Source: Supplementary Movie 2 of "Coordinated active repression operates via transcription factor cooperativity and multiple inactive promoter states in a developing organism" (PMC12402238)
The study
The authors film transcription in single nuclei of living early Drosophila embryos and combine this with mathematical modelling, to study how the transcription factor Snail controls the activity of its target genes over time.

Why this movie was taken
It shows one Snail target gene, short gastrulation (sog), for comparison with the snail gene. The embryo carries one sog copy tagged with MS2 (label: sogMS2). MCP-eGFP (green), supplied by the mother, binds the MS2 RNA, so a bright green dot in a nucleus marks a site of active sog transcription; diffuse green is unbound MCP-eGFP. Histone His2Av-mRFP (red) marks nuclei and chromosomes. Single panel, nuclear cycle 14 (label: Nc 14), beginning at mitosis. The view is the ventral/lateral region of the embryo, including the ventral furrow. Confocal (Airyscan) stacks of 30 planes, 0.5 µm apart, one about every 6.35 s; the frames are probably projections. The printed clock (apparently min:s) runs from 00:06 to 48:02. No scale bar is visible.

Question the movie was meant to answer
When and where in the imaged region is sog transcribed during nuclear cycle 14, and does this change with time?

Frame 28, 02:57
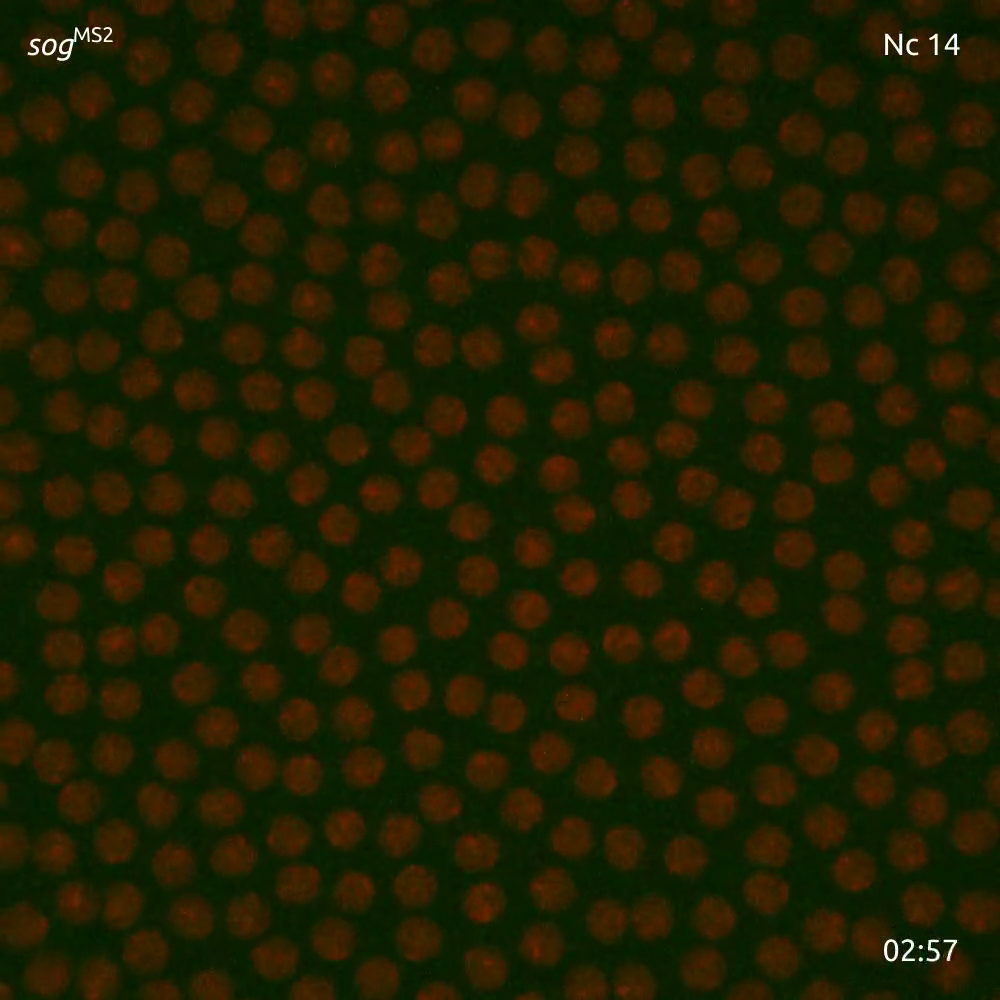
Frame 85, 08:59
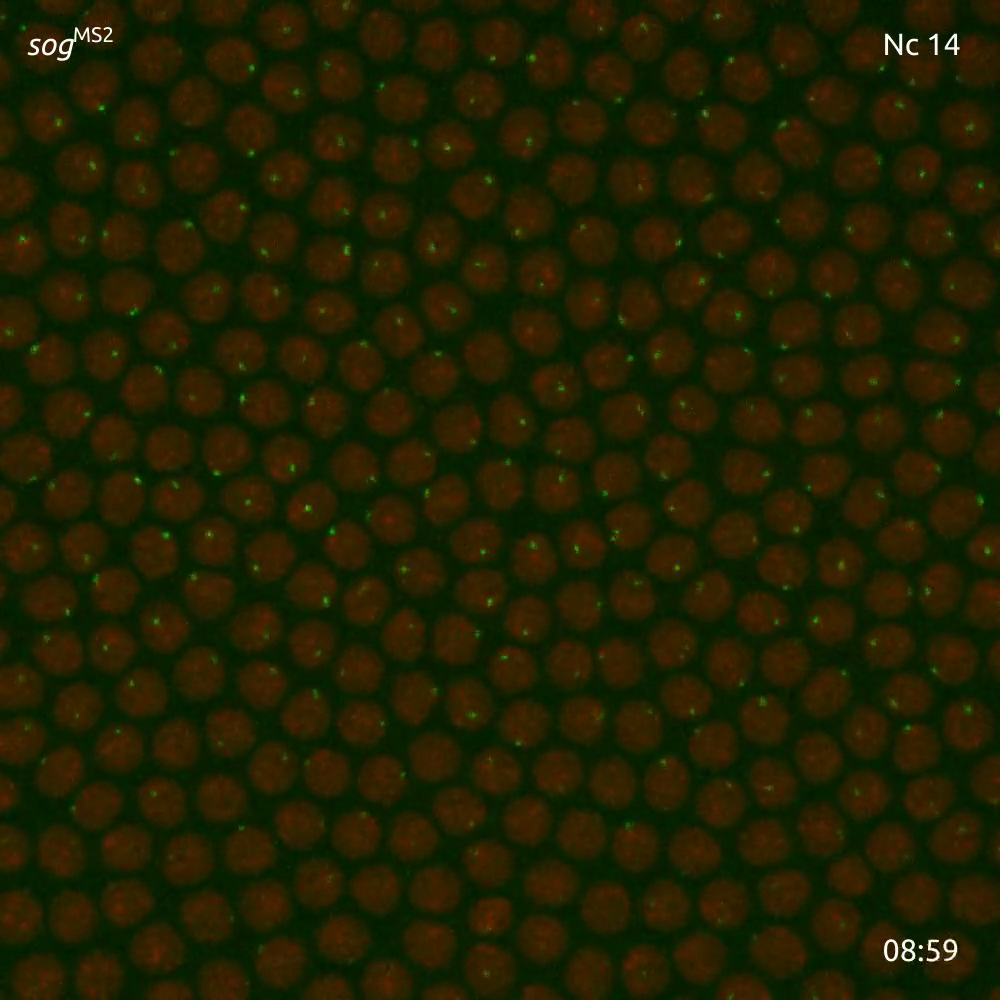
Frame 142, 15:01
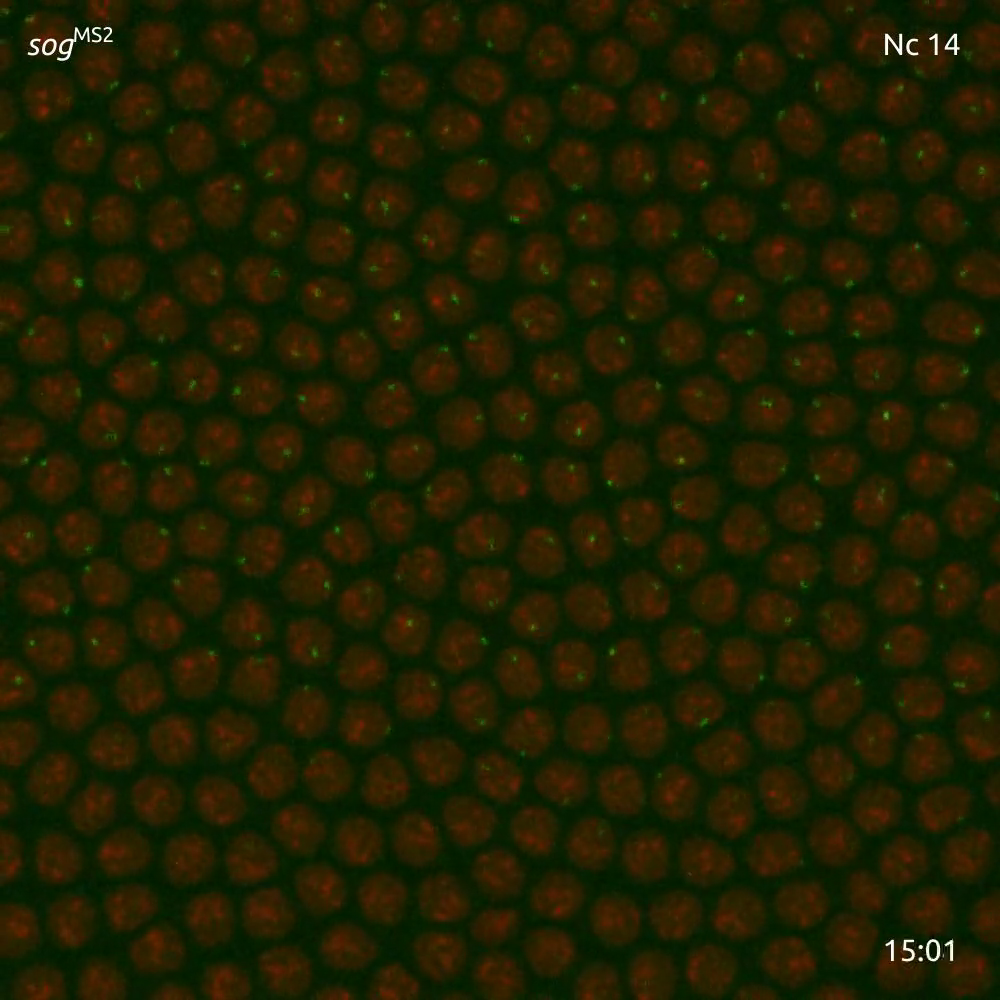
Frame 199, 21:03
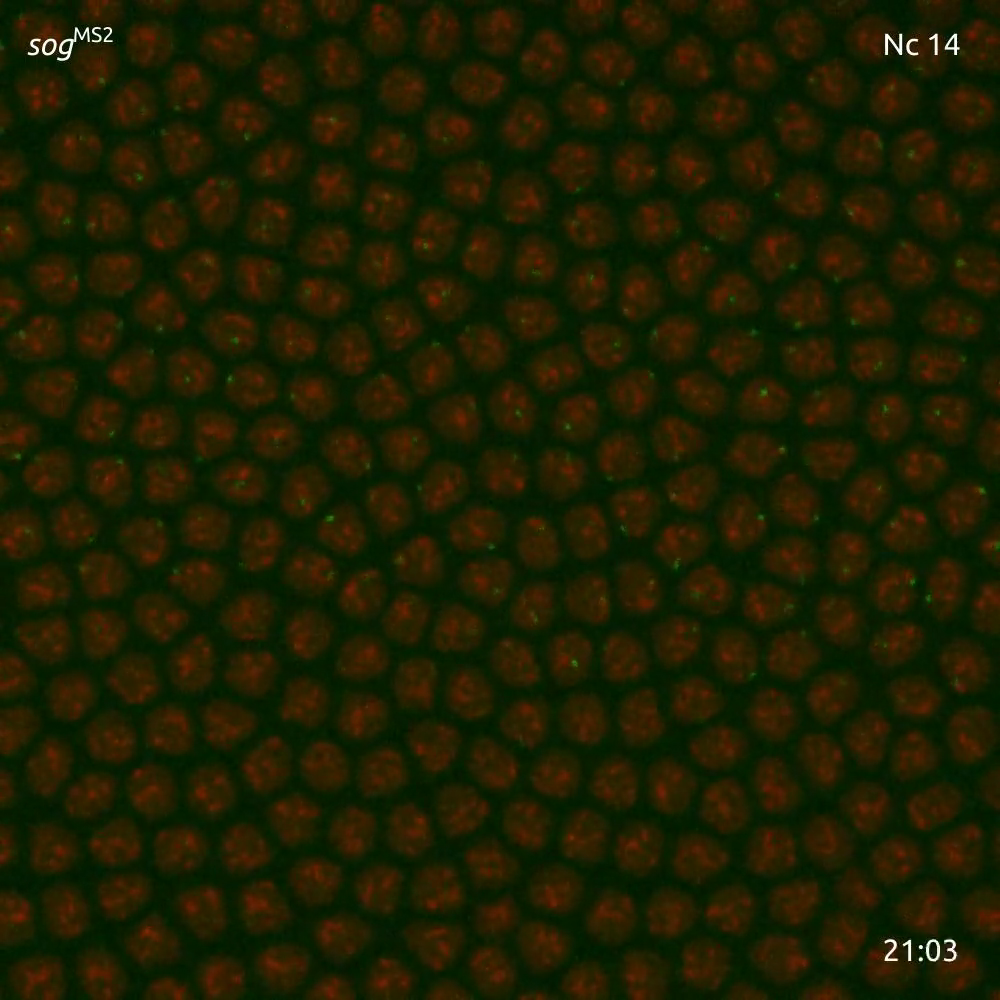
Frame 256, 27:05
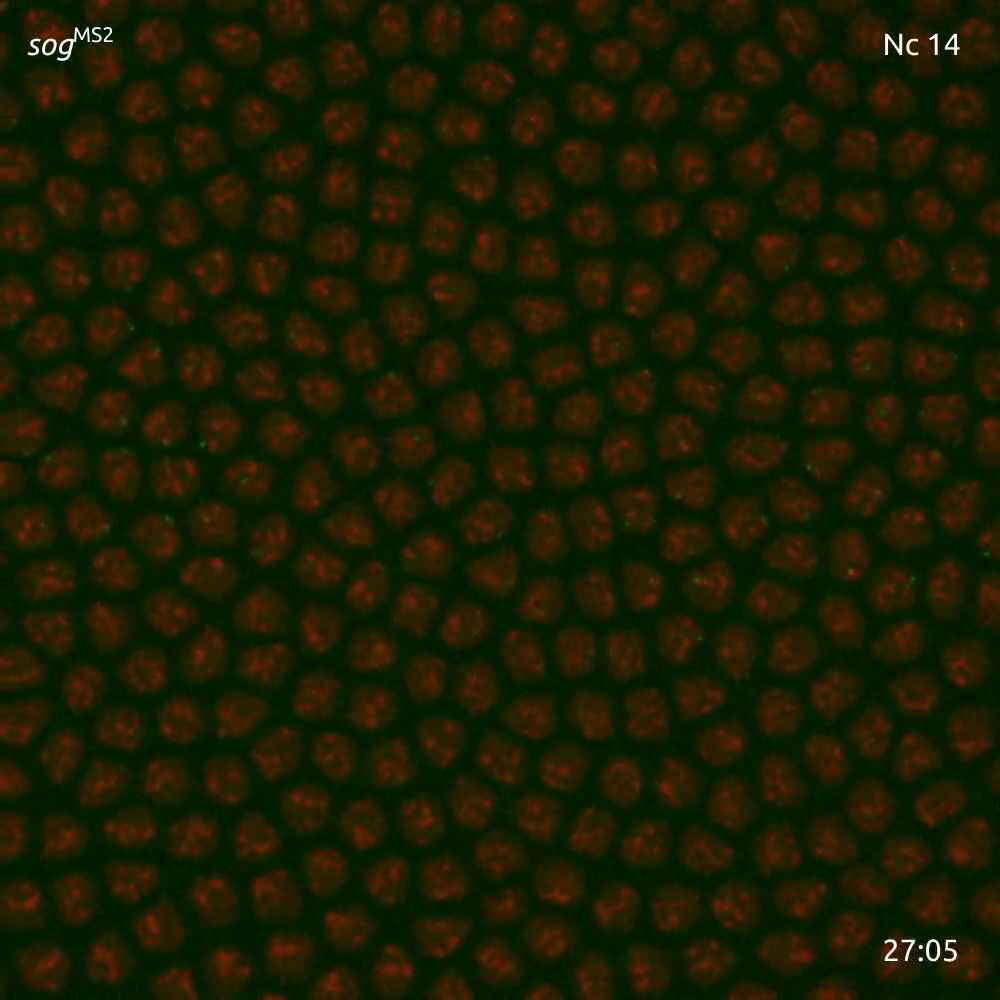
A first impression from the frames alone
Sog is silenced row by row through the mesoderm, as a front advancing at a near-constant pace. Seen: the silent zone widens by about two rows per six minutes from about 09:00 to 27:05, starting at the future furrow, and most nuclei it overtakes had been firing strongly. Known: Snail represses sog, and mature Snail protein is usually described as a broad plateau with a steep lateral edge. Such a plateau rising in step would silence all mesoderm rows at nearly the same time, not over about 18 minutes. Inference: rows may reach the Snail threshold at different times because snail is activated earlier or more strongly ventrally. Alternatively, Dorsal or Zelda input may make lateral promoters harder to repress. The front could therefore read out a temporal Snail gradient inside a tissue normally treated as one domain.

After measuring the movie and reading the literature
Gene silencing sweeps outward from the embryo's belly
In the one fly embryo available, the sog gene went silent first in nuclei nearest the belly midline and later toward the edge of the future mesoderm; a second embryo suggests, but does not prove, that this follows the order in which the Snail repressor builds up.

Not tested, first: I have one sog embryo and one Snail embryo. Cause would need both signals in the same nuclei, more embryos and altered Snail dosage; none is available here.

What is seen. sog is transcribed across most of the field, then lost from the presumptive mesoderm. I tracked 268 nuclei and assigned green spots to them. Of 101 mesodermal nuclei, 82 were ever on, and in these shutdown time correlates with distance from the final border at rho -0.87; row explains 77% of its variance. Medians run from about 11 min in the innermost rows to 23 min at the border. The order survives changes of threshold, strong nuclei only, and a relative criterion (half of own peak, rho -0.73). Drift during the front is about a third of a row and background is flat.

What went against the first description. The front covers about seven rows in 12-13 min and slows near the border. Inner rows were already weak at 7-9 min, and 16 of 30 nuclei in the three ventral-most bins were ever on. Scaling to own peak nearly halves the spread. The two innermost rows are not in order. Dorsal neuroectoderm also goes off at 22-25 min, so the border row's late shutdown cannot be credited to Snail; the secure part is rows 1-5.

Why outward? In the Snail-protein movie, nuclear Snail is graded inside the mesoderm in early nc14, border rows lagging, and the steep-edged plateau comes later. Matched by row and time, Snail at each row's shutdown is similar (2.1-2.5, CV 0.06, against about 0.17 for the two alternatives), and own-row matching was best in 15 of 15 alignments. But with half-peak times Snail at the switch drops from 2.5 inside to 1.8 at the border, so a single threshold is not established, and the support rests mainly on rows 1-2. Row-dependent activation remains a serious contributor. snaMS2 shows no clear front; snaDistal is uninformative.

The source shows sog at two times with a mesoderm line (Fig. 2g), pools switching times and averages Snail over the mesoderm. I found no analysis by row, but supplementary figures were not viewed. Progressive Snail repression of sog is known (PMC11993255), as is ventral-to-lateral activation of other genes (PMC8722393). Key fixed-embryo papers could not be opened. I therefore call this a new case of a known kind: a measured row order in one embryo, with Snail timing as the likeliest, unproven, cause.

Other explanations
1. Row-dependent activation (Dorsal/Zelda make lateral promoters stronger or harder to repress): about 25% as main cause, and may add. For: ventral rows peak 3-4 times lower; Snail at half-peak is not constant across rows. Against: order survives control for peak; Snail is already graded when inner rows are weak, so repression may explain the low peaks.
2. Detection effect, equal decay from unequal amplitudes: about 10% as main cause, a definite contributor. For: spread shrinks when scaled to own peak. Against: half-peak rho -0.73, strong-only rho -0.90.
3. Field-wide decline or bleaching: neuroectoderm falls to half its peak at about 18-19 min, and dorsal neuroectoderm is off by 22-25 min. It contaminates the border end of the front but cannot order rows 1-5; neuroectoderm half-times show no positional trend (rho 0.10, n=117).
4. Curvature, focus or drift: about 5%. Background flat, nuclei tracked, drift a third of a row during the front.
5. Mitotic wave: about 1 min and last in mid-field, so it cannot produce 12 min (supplied frames).

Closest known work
Nearest opened: PMC11993255 (passages): endogenous sog-MS2; states that sog is progressively repressed in nc14 mesoderm by increasing Snail, citing McHale et al. 2011, and compares sog kinetics across space after Dorsal export. Same gene and cause; the passages read give no row-by-row shutdown order.
PMC12402238 (source, opened in part): same sog and Snail movies, thresholded repression on pooled nuclei.
PMC8722393 (opened, passages): T48/mist activation expands ventral to lateral in the mesoderm; same geometry, activation rather than repression.
PMC6927530 (opened, passages): live sog_Distal reporter with a Snail-set ventral boundary; no per-row shutdown in passages read.
PMC3186076 (Bothma 2011): tried, not in the open collection. McHale 2011: not opened. Either may already describe this order in fixed embryos.
Left as new: the measured per-nucleus order and its match to row-wise Snail, in one embryo each.

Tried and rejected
Constant-speed front: rejected. Strictly single Snail threshold: not upheld with half-peak times. Neuroectoderm as control: no trend in half-times, but dorsal neuroectoderm does shut off at 22-25 min by the sustained-off measure. snaMS2 as second front: from 2.8-min bins, read by eye, rows ventral of y 300 halve between about 18 and 21 min with no clear ventral-first order; this counts against a general Snail-target front, though that view is centred where Snail is nearly flat and sna has other activators. snaDistal: spot counts swamped by noise; by eye dots persist to gastrulation. First batch run gave no output and was redone on every third frame. Seven searches were made; none returned a paper reporting row-wise sog shutdown.

